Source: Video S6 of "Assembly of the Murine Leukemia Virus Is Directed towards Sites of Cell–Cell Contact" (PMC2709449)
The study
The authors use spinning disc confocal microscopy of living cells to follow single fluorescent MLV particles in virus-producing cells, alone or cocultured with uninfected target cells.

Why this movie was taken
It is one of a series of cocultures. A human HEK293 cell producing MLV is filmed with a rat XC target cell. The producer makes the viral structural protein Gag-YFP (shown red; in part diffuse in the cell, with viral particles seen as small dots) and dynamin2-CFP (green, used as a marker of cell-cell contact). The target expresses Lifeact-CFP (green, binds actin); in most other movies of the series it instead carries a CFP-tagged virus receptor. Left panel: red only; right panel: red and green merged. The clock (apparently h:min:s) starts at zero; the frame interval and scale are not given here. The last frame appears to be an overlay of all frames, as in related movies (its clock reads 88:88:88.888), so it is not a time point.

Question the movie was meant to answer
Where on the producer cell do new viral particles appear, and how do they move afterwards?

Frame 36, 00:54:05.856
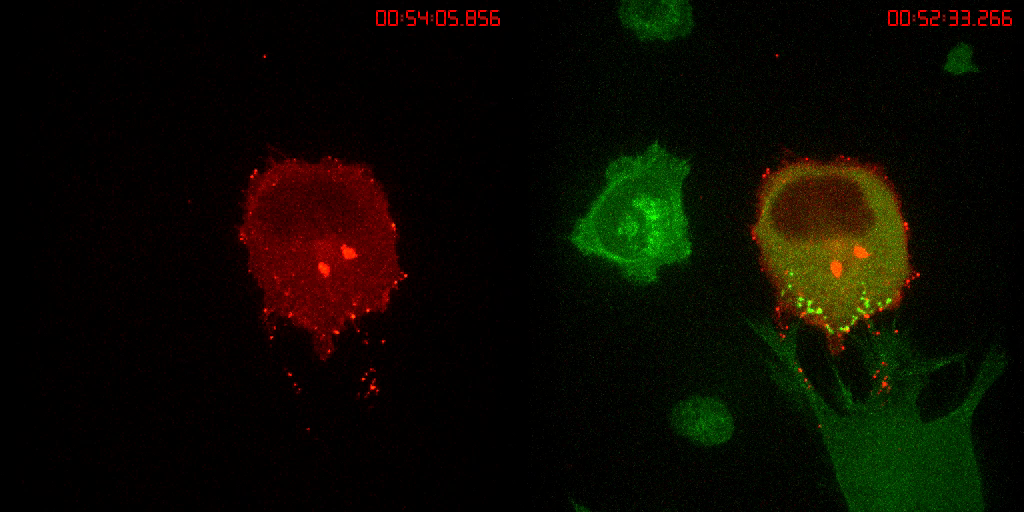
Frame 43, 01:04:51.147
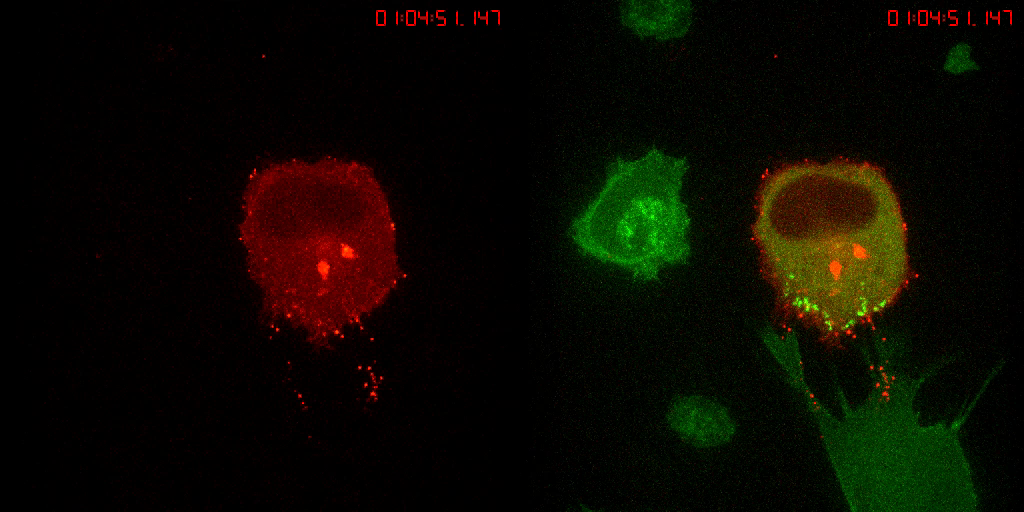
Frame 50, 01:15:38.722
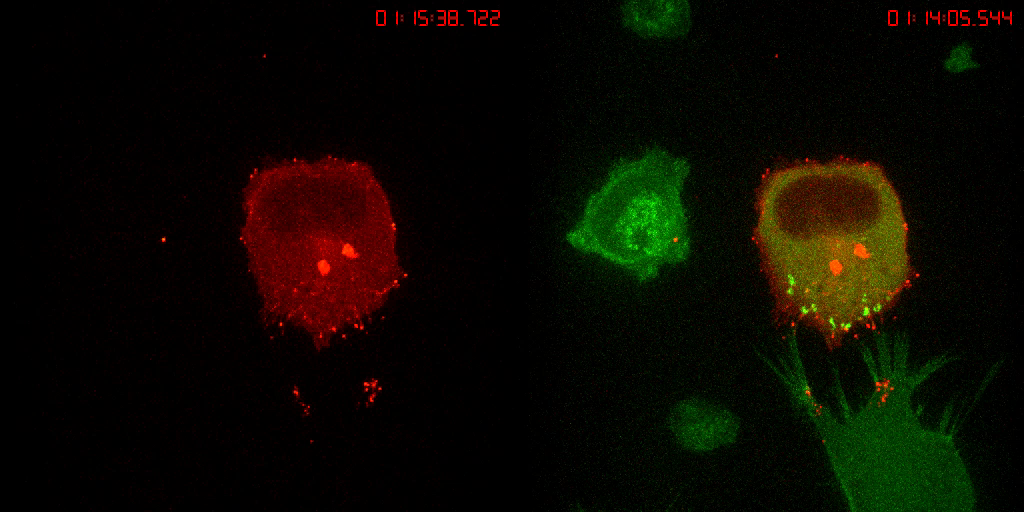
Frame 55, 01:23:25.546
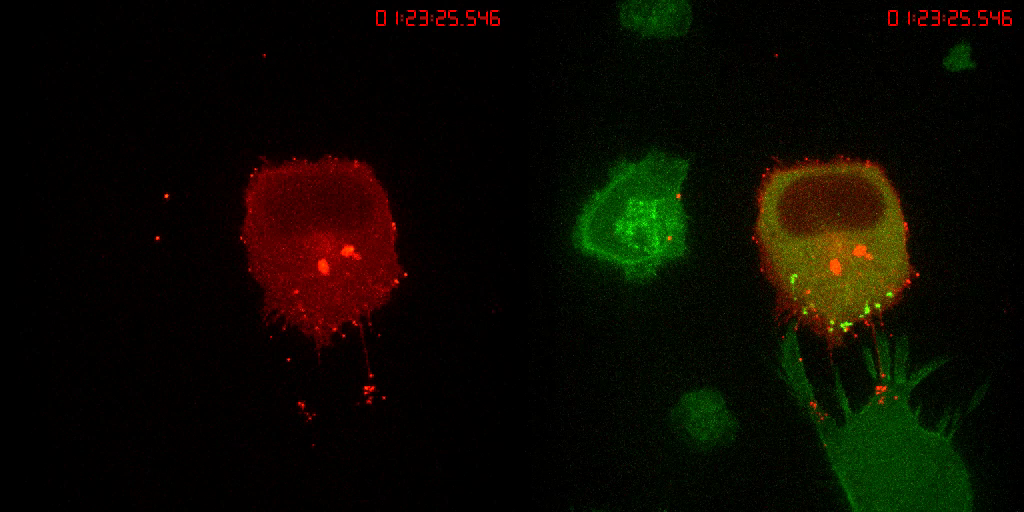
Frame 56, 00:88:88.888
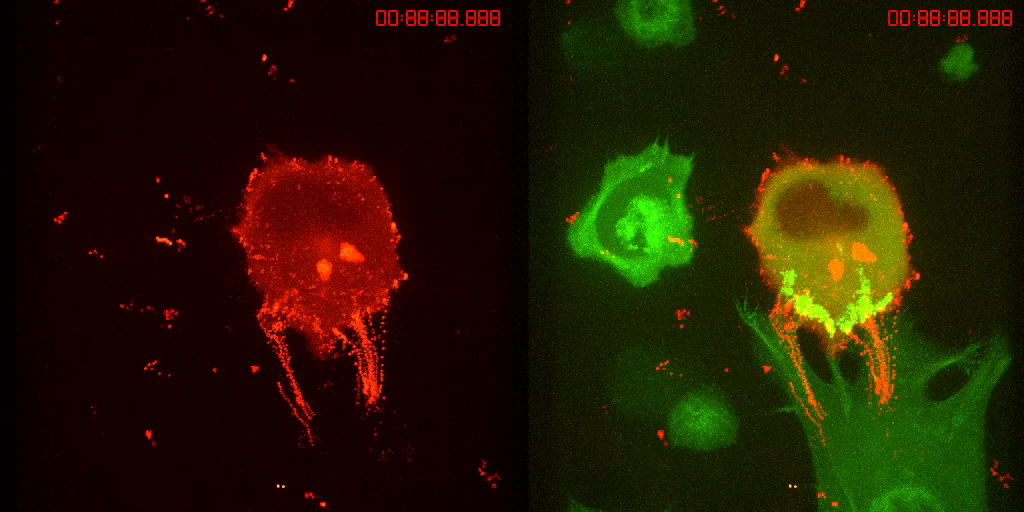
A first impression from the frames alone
A late crossing dot trails a continuous Gag-YFP thread from the producer. Seen: from about 77 min a bright dot leaves the contact edge and advances along a target spike, with a thin Gag-YFP line stretching behind it. The line still joins the producer at 83 min, and a second faint thread extends from the lobe tip. Established: MLV can move along filopodial bridges between cells. Inference: the particle may be a bud, or receptor-bound virus, still tethered to producer membrane and towed by the target, so outward movement can precede release. The dotted strings at about 61 to 63 min may be earlier threads too dim to resolve. A pushing producer filopodium is the main alternative.

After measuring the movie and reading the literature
A virus dot drags a thread from its producer
In one event near the end of the film, a virus-like dot moves from the cell that made it along a finger of the neighbouring cell while a lengthening glowing thread still appears to join it to its maker, so it may have begun to travel before it was released.

Virus particles at a cell contact are usually taken as released once they travel towards the target. One event at the end of this movie may be an exception. A bright Gag-YFP dot leaves the producer and slides along a target spike in frames 51-55, while an unbroken thin red line lengthens behind it to the producer. The line stands 14-36 times above the spread of parallel lines in frames 52-55, is present in both red panels, and is not a repeated frame.

What is seen ends there. The tests that would show why could not be run: there is no separate label for producer membrane or actin, no electron microscopy of this dot and no cutting of the thread, and the film stops before it breaks. There is 1 clean event, and 0 of 5 other movies repeats it.

The useful control is in the same movie. In 20 earlier frames the topmost dot in this corridor scores -3 to 5.5 for a trail, against 42 and 30 for the threaded dot in frames 52 and 53. One unthreaded dot moves at 6.4 px/min and the threaded one at 6.5, which excludes blur and hints that the target's surface moves both. That is one track against one. Thread signal roughly triples as it grows, suggesting supply from the producer, but dips at frame 54. Green excess is low, 1-7 against about 18 expected for producer cytoplasm, yet is above zero in frames 52-53, and the producer lobe is poor in green too.

Two measurements went the other way. A generic trail score over 846 dots ranked rim and cluster dots above this one, and mean intensity along the corridor does not separate it from controls, because other dots lie on the line.

Towing of an unreleased bud is thus favoured only modestly (33%); a producer filopodium growing outward is the main rival. The lobe-tip thread is clear only in frame 55, and the earlier dotted strings are not dim threads. Video S2 and S10 have related strands, probably partly retraction fibres; S4 shows none, S7 is too crowded, and S12 was only skimmed.

In the passages read, the source describes release before migration and no thread; Figure 7J hides it by merging frames. The nearest paper opened shows HIV-tipped, still tethered filopodia of dendritic cells. The earlier MLV bridge paper was not read. I score this a new case of a known kind.

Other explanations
Producer filopodium growing by its own actin with the dot at its tip (about 30%): explains the straight line; HIV does this in dendritic cells. The matched speed and path argue against it, from one track each; no producer actin label, so not excluded.
Retraction fibre left as producer and target separate, dot merely nearby (about 8%): plausible for the Video S2 and S10 strands. Here the producer edge stays near y 325 by eye while the dot moves 40 px.
Released particle sliding along a thread already there (about 5%): by eye the thread never extends ahead of the dot; frames 49-50 were not scored for a trail.
Row of free particles or motion blur (about 1%): unbroken line over four frames, steady growth, and an equally fast dot leaves no trail.
Green-to-red bleed-through (about 1%): little green excess, and neighbouring spikes look dark in red.

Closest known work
Nearest that I opened: PMC3369929 (passages read). In HIV-infected dendritic cells, over 90% of filopodia carry budding HIV at the tip, still tethered, and touch T cells. Same: Gag-capped producer process meeting a target before release. Different: HIV and dendritic cells, Diaph2-dependent producer filopodia sweeping at about 1.1 um/s and scanning at 0.34 um/s; here MLV and HEK293, with the dot moving along a target spike at roughly 0.025 um/s (scale inferred).
PMC2709449, the source (read in large part): MLV moves along filopodial bridges after stated release; no tether found.
PMC11257967 (opened by term search): only its reference list was returned; nothing usable.
PMC2999393 and PMC8074074 (search result only): tetherin restricting HIV transfer; H5N1 passing by trogocytosis without release.
The earlier MLV filopodial-bridge work cited by the source as reference 14 did not come up in the search, was not read, and could already show this.
Left as new: one MLV example of a thread lengthening behind a dot that moves at the speed of an unthreaded one.

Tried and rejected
A generic trail score on 846 dots was dominated by dots near the producer rim and in clusters: its highest scores (55, 44, 43) were not the threaded dot (27 in frame 53), so it does not support the finding; it was replaced by the corridor-matched score, chosen after that result. Mean-minus-background in the corridor also fails to separate thread from control (55 in frame 40). The target edge could not be located by threshold. A panel offset of 514 px used for display was corrected to 512 for measurement. Dotted strings at 61-63 min as dim threads: not supported. Video S2 strands as a direct repeat: downgraded, since green strands of the target lie beside several, they are broad, and they emerge as a gap opens.

